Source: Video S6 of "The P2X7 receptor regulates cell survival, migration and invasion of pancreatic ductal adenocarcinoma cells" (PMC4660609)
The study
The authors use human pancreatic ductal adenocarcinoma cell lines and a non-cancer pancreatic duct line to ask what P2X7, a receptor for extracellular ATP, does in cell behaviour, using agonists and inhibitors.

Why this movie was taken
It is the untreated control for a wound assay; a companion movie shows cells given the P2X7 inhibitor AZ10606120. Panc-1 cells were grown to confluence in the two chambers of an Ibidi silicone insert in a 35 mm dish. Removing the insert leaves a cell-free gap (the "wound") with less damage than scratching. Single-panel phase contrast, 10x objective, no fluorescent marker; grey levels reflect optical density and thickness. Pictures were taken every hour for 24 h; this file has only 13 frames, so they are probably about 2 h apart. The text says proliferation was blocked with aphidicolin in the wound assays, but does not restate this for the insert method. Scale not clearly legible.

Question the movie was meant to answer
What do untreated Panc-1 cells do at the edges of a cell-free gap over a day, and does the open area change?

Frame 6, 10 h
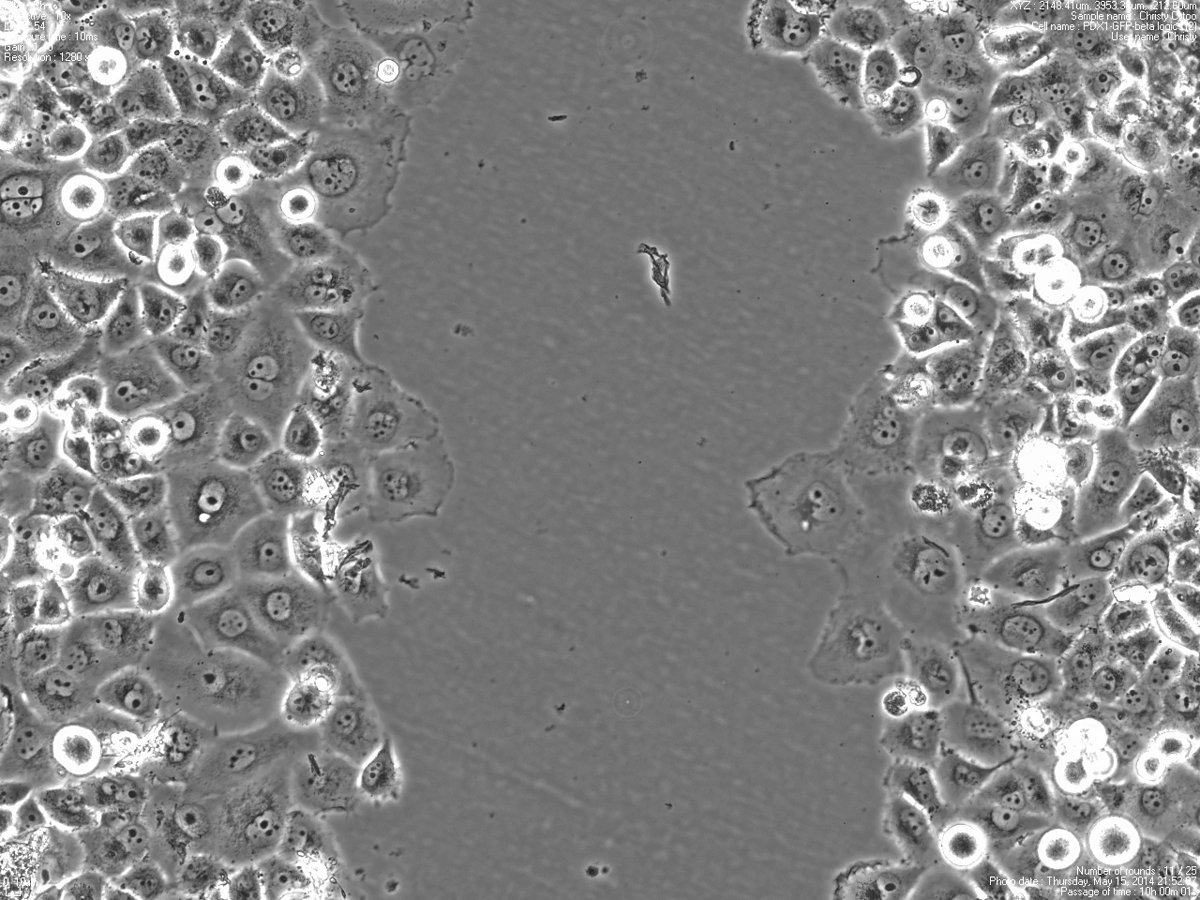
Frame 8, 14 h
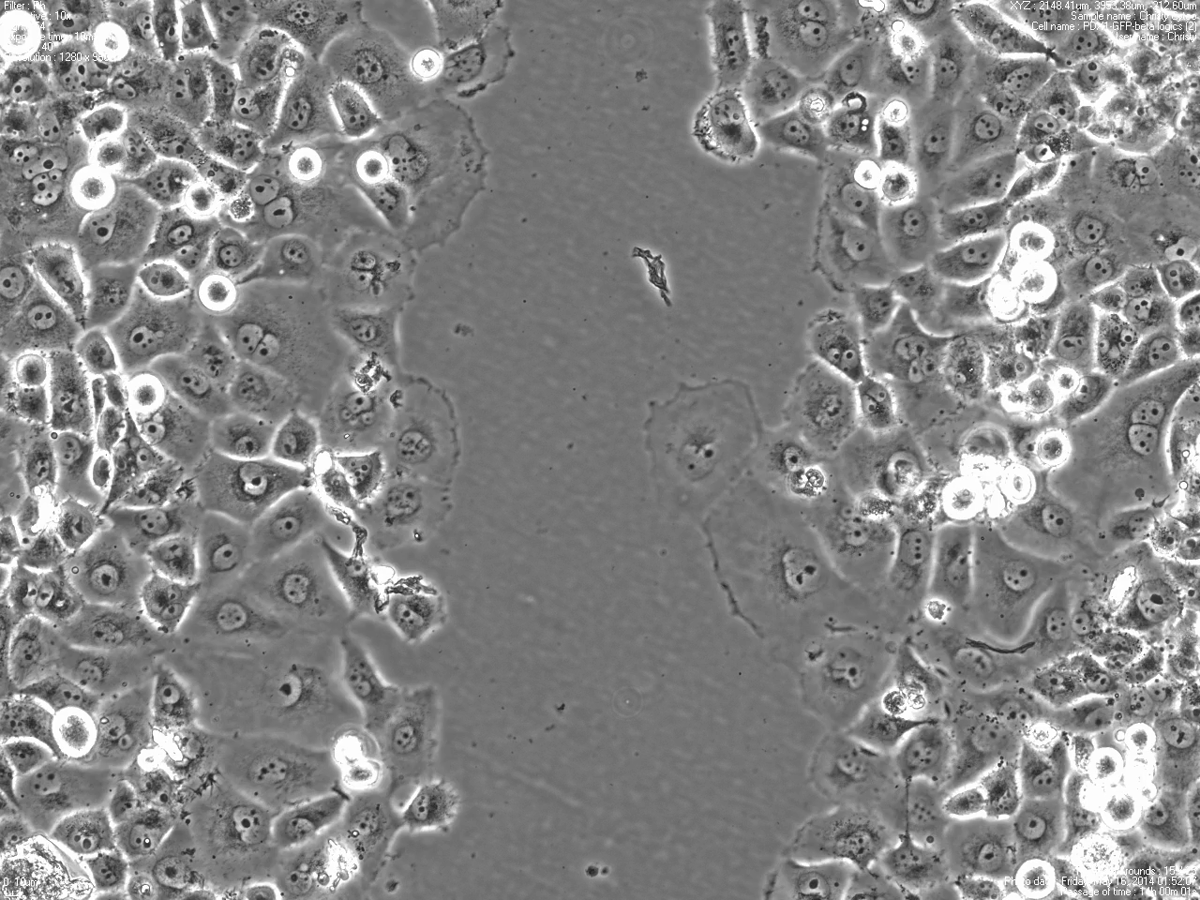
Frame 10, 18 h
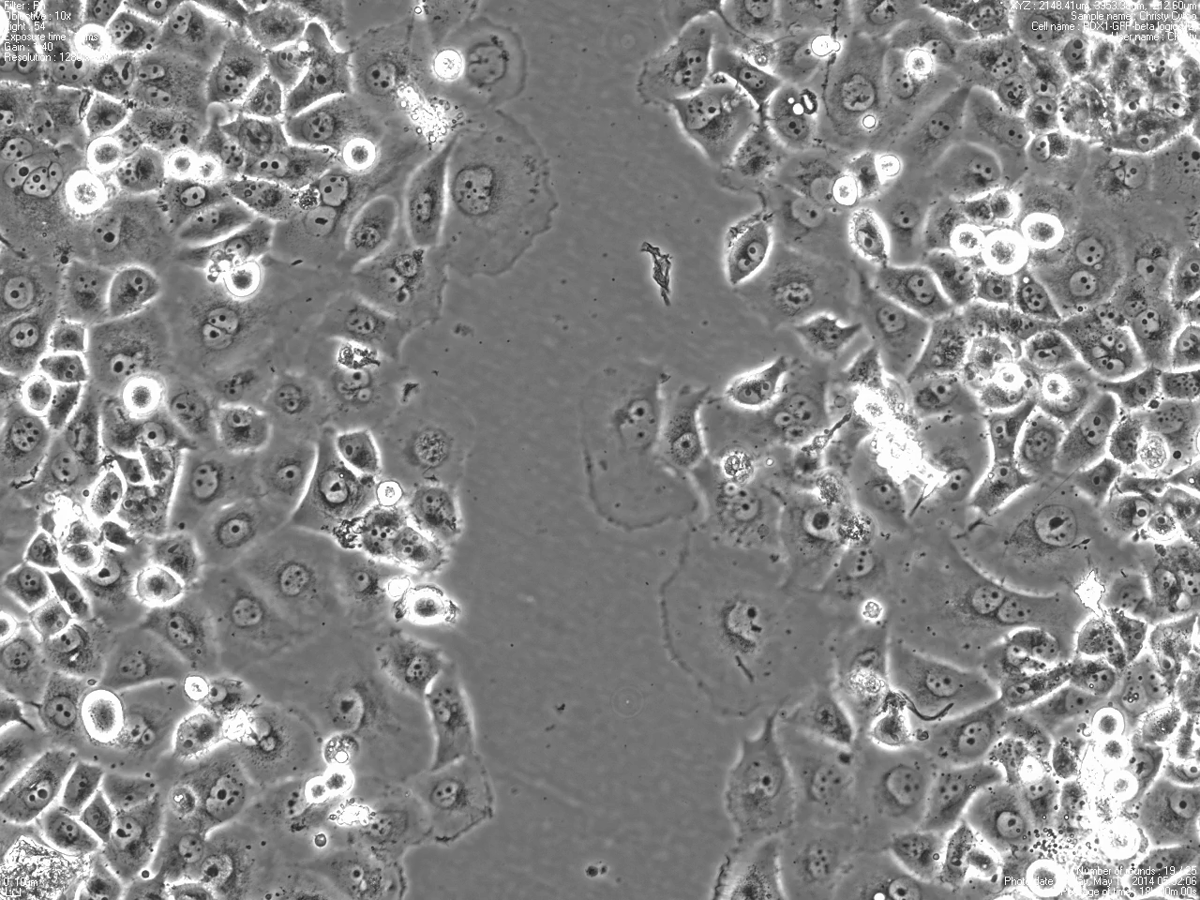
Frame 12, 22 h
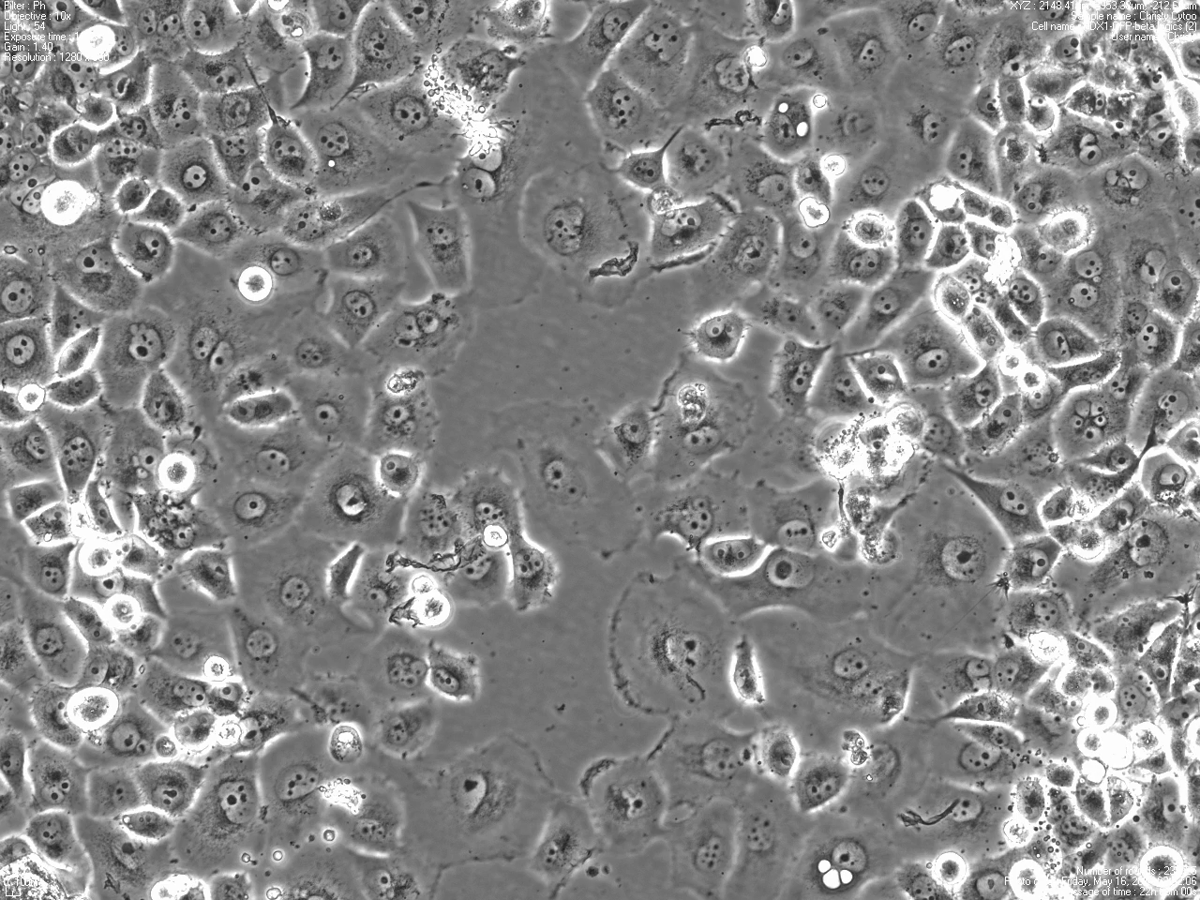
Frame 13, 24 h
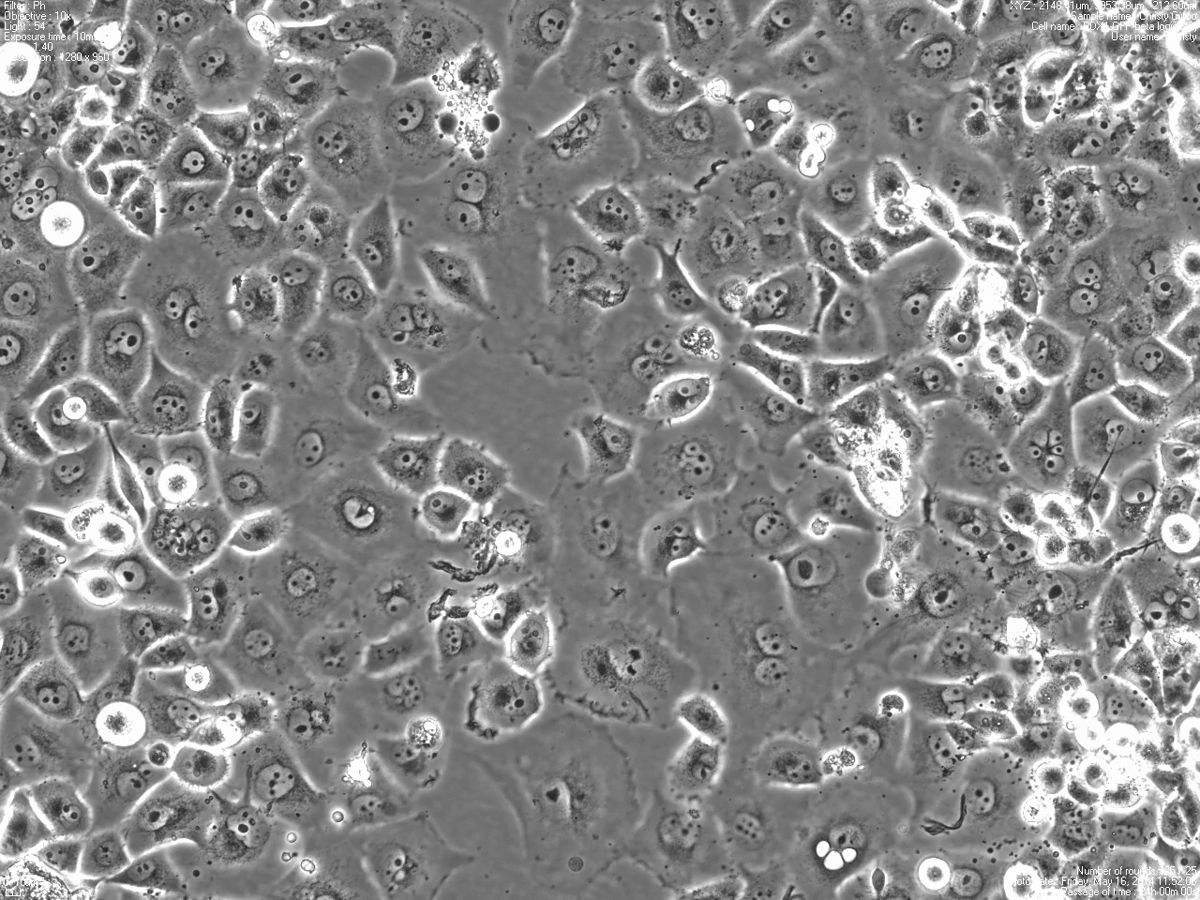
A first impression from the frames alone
Edge cells round up for hours without visible division; one flattens again. Frames: the right-edge cell is round or oval from 10 to 14 h and flat with one nucleus by 16 h. The left-edge cell is round with a smooth outline from 18 to 22 h and is gone by 24 h, with attached cells at its place. Established: normal mitotic rounding is brief and ends in two cells, and P2X7 activation can cause reversible membrane and shape changes in other cells. Inference: this could be prolonged contraction, a purinergic response or mitotic arrest followed by slippage. Slippage would also offer a route to the multinucleate or lobed nuclei in this culture.

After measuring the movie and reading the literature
One edge cell rounds, probably without dividing
In an untreated pancreatic cancer culture, one of two reported cells beside the gap looked round or raised in three pictures over 4 hours and then went back to its earlier shape as one cell, so it probably did not divide, while the fate of the second and the cause of both remain untested.

Rounding in culture usually means division. The first reader saw two edge cells that rounded for hours without visible division and suggested contraction, an ATP response or failed mitosis. The decisive tests, a chromatin marker and pictures every few minutes, cannot be run on this file.

The printed clock confirms 2 h between frames. One of the two cells fits the description in part. The right-edge cell is compact at 8 h, round or oval with a complete halo at 10, 12 and 14 h, and at 16 h has its 8 h halo and radius again. It is not flat then, as the reader wrote. One cell goes in, one comes out, and its neighbours keep their order by eye. Before and after, the interior appears alike: one large nucleolus, a dark wedge, a clear patch. Mitosis, slipped or not, takes the nucleolus apart, so a restored layout argues against it (established knowledge plus inference).

Several measurements do not help this reading. Template matching puts the before/after pair in the top three in only 3 of 6 tests and fails across the shape changes. Matches between its round frames are strong but unspecific: 4 to 15 places per whole frame match as well. For the same reason a round cell at 22 h cannot be called the same cell, and the direct test ranked it 23 of 95. I withdraw the earlier suggestion of repeated contraction.

The left-edge cell contracts under debris from 16 h and is round from 18 to 22 h. At 24 h two attached cells lie there: daughters, or the respread cell and a neighbour. Templates could not decide. Methods name aphidicolin only for the scratch assay, so division may have been possible.

Cause is untested. A round body also persists at the edge with inhibitor. The inhibitor movie has fewer round bright objects (2 to 14 against 16 to 23), which would suit a P2X7 effect, but it is one movie each, on different days and with less cell area. Edge density exceeds interior in 6 of 13 and 7 of 13 frames: edge specificity is neither shown nor excluded.

The paper's figure for this experiment shows stills and open area only. Interphase rounding after partial detachment is known in HeLa cells. What remains is one probable, ordinary example in one Panc-1 cell.

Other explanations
1. Division with a daughter missed, or two cells confused: about 20 % right cell, about 45 % left. For, right: identity across rounding is not proved. For, left: round with a dark centre, then two attached cells. Against, left: neighbours moved tens of pixels in 2 h, so one may be a migrant; the nucleus at (497,612) resembles the 14 h one by eye only.
2. Mitosis with slippage, right cell: about 15 %. For: dark irregular centre at f6 and f8, one cell out. Against: similar nuclear layout before and after by eye, no added lobes or micronuclei seen. Not tested with a DNA marker.
3. Dying or loose cell, right cell: about 10 %. Against: it later shows its attached shape and nucleus.
4. P2X7 or ATP as the cause (a cause, so it may overlap with contraction): under 10 %, no positive evidence. No ATP or calcium readout. A round edge body also occurs with inhibitor. Round bright objects number 16 to 23 per frame here and 2 to 14 with inhibitor; that difference points in the direction a P2X7 effect would give, but there is one movie each, on different days, with less cell area and loose or dead cells counted.
5. Edge-specific behaviour: not shown and not excluded. Density of round bright objects was higher at the edge than inside in 6 of 13 main frames and 7 of 13 companion frames; the counter cannot tell attached from floating cells.

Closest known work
Nearest opened: PMC10165398 (passages read). HeLa interphase cells round actively by ROCK and actomyosin after partial loss of adhesion, resembling mitotic rounding; treated cells can respread on a substrate. Same: interphase rounding with respreading possible. Differs: enzyme-triggered, minutes, HeLa. Left as new: at most one spontaneous example in untreated Panc-1 at a gap, seen over 4 h, mechanism untested.
PMC10551030 (passages read): label-free criteria, mitosis called from rounding plus condensed chromosomes with two daughters on success; a criterion, not the event.
Not opened: PMC7098889 (slippage), PMC7563411 (entosis), PMC9570466 (P2X7 and astrocytes).
Eight searches (titles and abstracts) surfaced no Panc-1 report of this event, which does not show that none exists.

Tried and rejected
Dropped as the 'right-edge cell': the upper-right leader (f6-f8) and the lower-right cell (f6-f7), both spread with visible nucleoli. Withdrawn from my first report: the claim that the 22 h round cell is probably the same cell; a control showed that many round cells match as well. Narrowed: the edge count, which I had read as against an edge effect, is mixed. Corrected: eight searches, not nine. First template run timed out. Entosis was considered for the wedge-shaped nucleus; no inner cell shown. Mitosis duration in Panc-1: nothing relevant found.

